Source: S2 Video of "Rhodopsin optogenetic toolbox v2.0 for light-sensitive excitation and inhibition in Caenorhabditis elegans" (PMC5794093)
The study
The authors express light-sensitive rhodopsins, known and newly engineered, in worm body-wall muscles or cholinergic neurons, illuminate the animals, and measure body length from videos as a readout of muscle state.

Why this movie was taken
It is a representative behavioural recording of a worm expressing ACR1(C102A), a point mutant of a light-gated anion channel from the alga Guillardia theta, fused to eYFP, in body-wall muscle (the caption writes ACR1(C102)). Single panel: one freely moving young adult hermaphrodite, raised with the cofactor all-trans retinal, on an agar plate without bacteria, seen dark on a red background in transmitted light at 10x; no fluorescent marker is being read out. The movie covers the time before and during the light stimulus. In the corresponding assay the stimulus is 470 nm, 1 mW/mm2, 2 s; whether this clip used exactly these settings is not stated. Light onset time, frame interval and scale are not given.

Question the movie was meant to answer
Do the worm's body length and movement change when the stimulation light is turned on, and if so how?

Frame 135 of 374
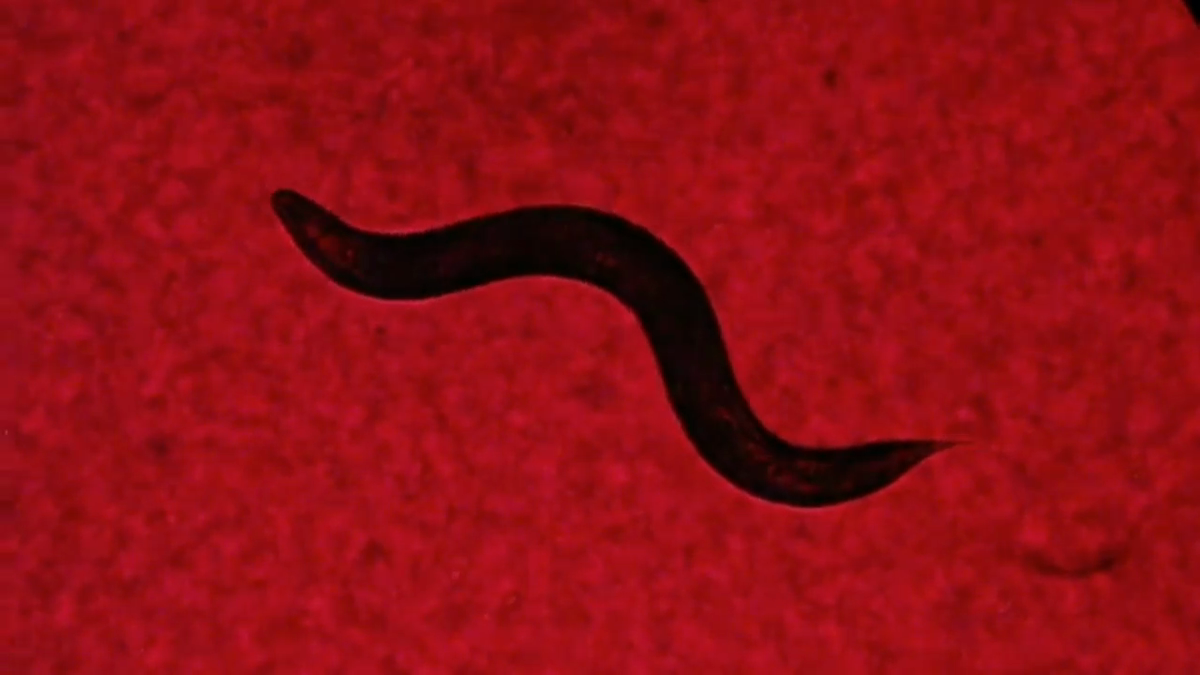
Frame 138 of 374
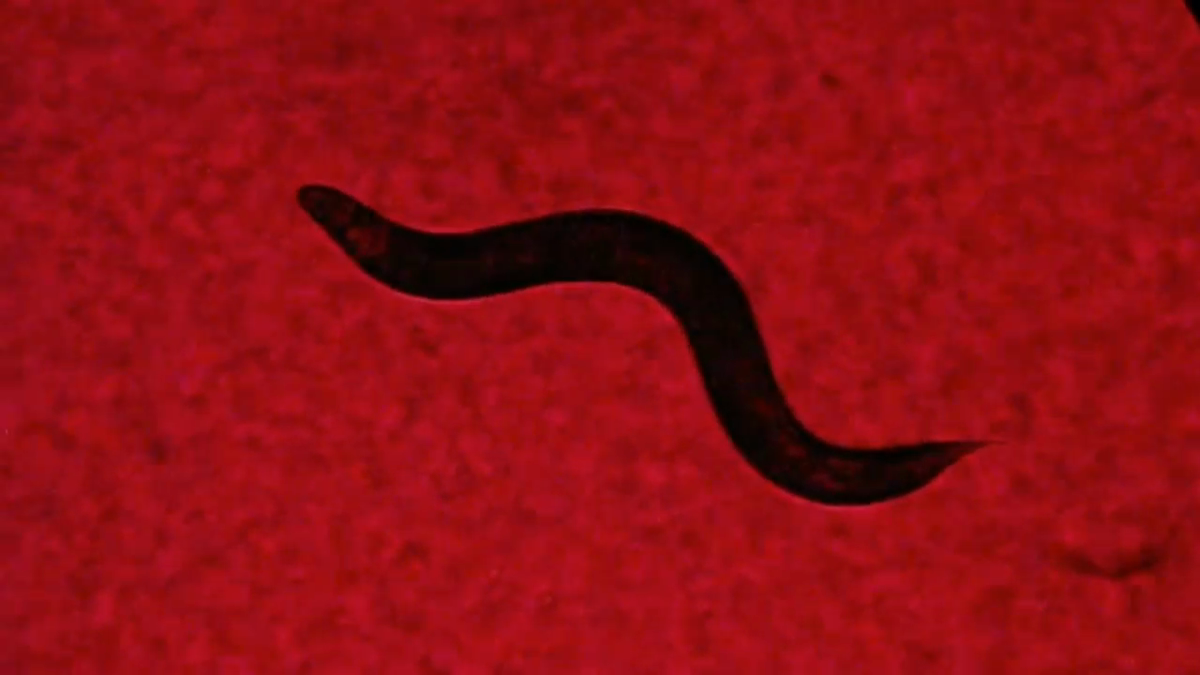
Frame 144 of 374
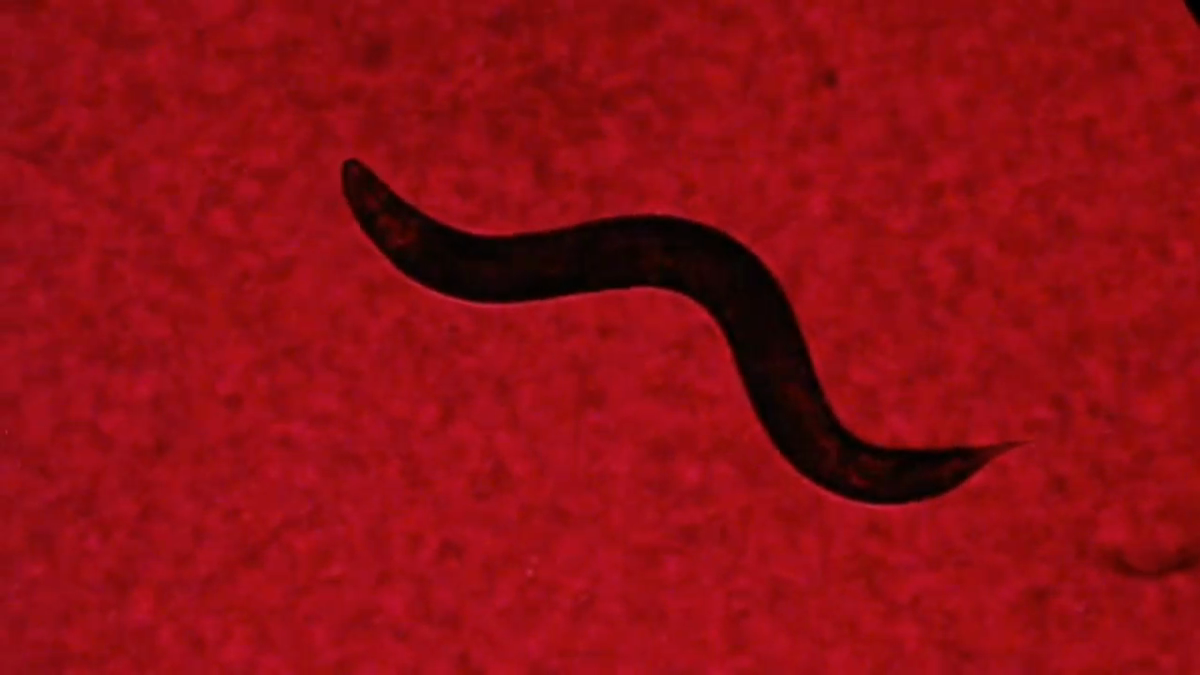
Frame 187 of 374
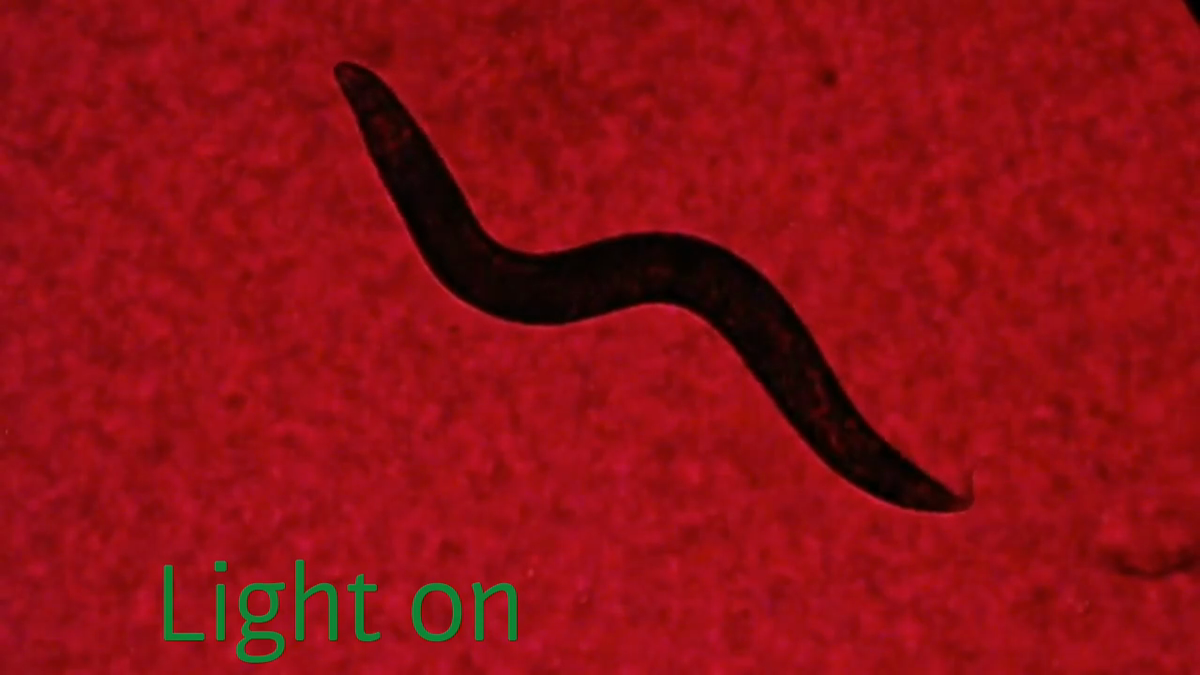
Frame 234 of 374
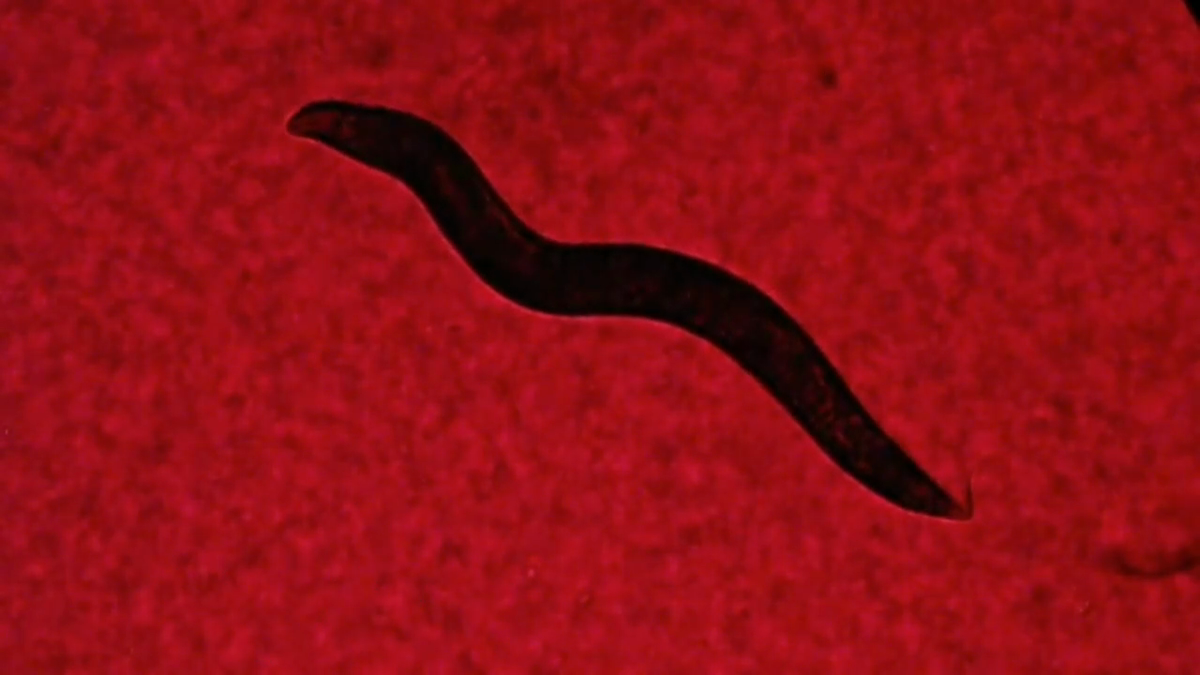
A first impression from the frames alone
Lengthening peaks early and fades while the light label is still on. Seen: midline length rises by about 3 to 4% within about 20 frames of the label, then falls to about 1% above the pre-light level before the label goes off, with no distinct step at its removal (notes' tracing). Known: a slow-closing channel under continuous light would be expected to hold relaxation. Inference: channel current may decline, chloride may load the muscle and weaken inhibition, or contraction may return by other means. A tracing bias is also possible, because the posture changes at the same time.

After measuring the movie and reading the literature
Early length loss sits in the head
In one worm carrying a slow light-gated inhibitory channel in its muscles, body length rises by almost 4% after the light label and loses most of that before the label ends, while the trunk stays thin and the pharynx end of the body looks shorter, a head change no larger than that seen in normal crawling.

The fade in total length is there in the one ACR1(C102A) worm filmed (1 of 1), but its cause cannot be told from this movie. The missing tests come first: no second animal, no retinal-free control, no cuticle-fixed marks and no current or calcium record exist here. The one test of the regional reading in another movie came out against it.

With the label on in frames 169-228, length peaks at +3.8% at frame 186, is +1.1% in the last 14 labelled frames, and reaches baseline soon after without a step at label removal. A simulated worm of fixed length in the same postures changes by at most 0.34%, in the direction that would hide the fade. Other tracing settings agree, except one that cuts off the pale head. Wander before the light is nearly as large as the fade, and the rise starts about two frames before the label.

The loss is not even along the body. Posterior width stays 2-3% reduced, outside its earlier range, and the tail does not move. The part in front of the gut edge goes from about 116 px at the peak to 92, then 85 px, and back to 111 px as total length recovers with the label off. This favours head shortening on a trunk that stays relaxed over a whole-body loss of inhibition. Three measurements limit it. Head length ranged from 81 to 120 px in crawling before the light, and the baseline window was a long-head moment. The tail-to-mid-gut distance also gives back about a third of its gain. And in S3, where ACR1 is in cholinergic neurons, total length also fades under the label (1 of 2 movies opened), but there the head stays thin and the change is at the tail end. So the likeliest account is ordinary movement of the head on top of a relaxed trunk. Tilt, gut movement or some loss of channel current remain open.

The paper already plots a form of this. Its mean trace (Fig 3f, n=8; S5h) peaks near +3% and sags to about +1% two seconds after light-off, later than in this clip. Neither the passages read nor Table 1 comments on it. A fast component of channel closing, and closing by red light, are in S5i, and PMC6051594 puts the slow phase at about half of the decay in bright light. Some sag is therefore expected.

What is left as new is small: in one worm, most of the early length loss lies in front of the gut edge while the rear trunk stays thin. It shows that whole-body length mixes regions, and it needs regional length in many animals before any claim about muscle.

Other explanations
1. Decline of channel current (fast component, desensitization, partial closing by the red observation light). About 20%. For: S5i HEK current falls to about half within 1 s of a flash and faster under 620-660 nm; PMC6051594: slow phase about 50% of decay at maximal light; the tail-to-mid-gut gain falls by about a third; the published mean also sags. Against: posterior width does not recover, length rises again with the label off, S3 fades with a different channel and tissue. 
2. Head tilt, roll or foreshortening, or movement of gut contents under a fixed head. About 20%. For: projected area falls from +1.5 to 0%, the pale head changes brightness, the landmark is optical. Against: head widening, which a truncated or tilted tip could partly mimic. 
3. True escape of head muscle from inhibition (mosaic array or stronger drive). About 8%. For: continued head bending. Against: the head length stays near its ordinary range; S3 shows the change at the other end. 
4. Chloride loading. About 2%. The authors infer gradient dissipation for ACR1/ACR2, but voltage loss over 5 s is small. 
5. Midline bias from straightening: rejected, wrong direction.

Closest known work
Nearest: PMC5794093 (source, opened, passages and figures): same strain and assay, mean trace with peak and sag. Left as new: only that in this clip (1 animal) the loss falls mainly within the label and lies mostly in front of the gut edge while the posterior trunk stays thin. 
PMC6051594 (opened, passages): GtACR1_C102A current decay is biphasic, slow phase about 50% at maximal light; no worm length. 
PMC6536681 (opened, passages): wild-type GtACR1/2 in C. elegans neurons, about 5% elongation in 1 s pulses, sustained paralysis; no fade described in the passages read. 
PMC11214052 (opened, no match for C102A or slow/fast closing). 
PMC5760098 (not opened, abstract opening only): ACR2 in body-wall muscle reduces pumping.

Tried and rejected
Posture bias in tracing: fixed-length rendered worm, at most +0.34%, wrong direction. 
Tail segmentation: fade unchanged with other openings. 
Splices or repeats: none in the window. 
Blue channel as an independent light marker: not usable, follows compression. 
First S3 trace failed and was replaced. 
Gradient edge tracker failed; the level-crossing edge was repeated at three levels. 
My own earlier reading, active head re-contraction as the main cause: lowered after the pre-light head range and the S3 regional test.

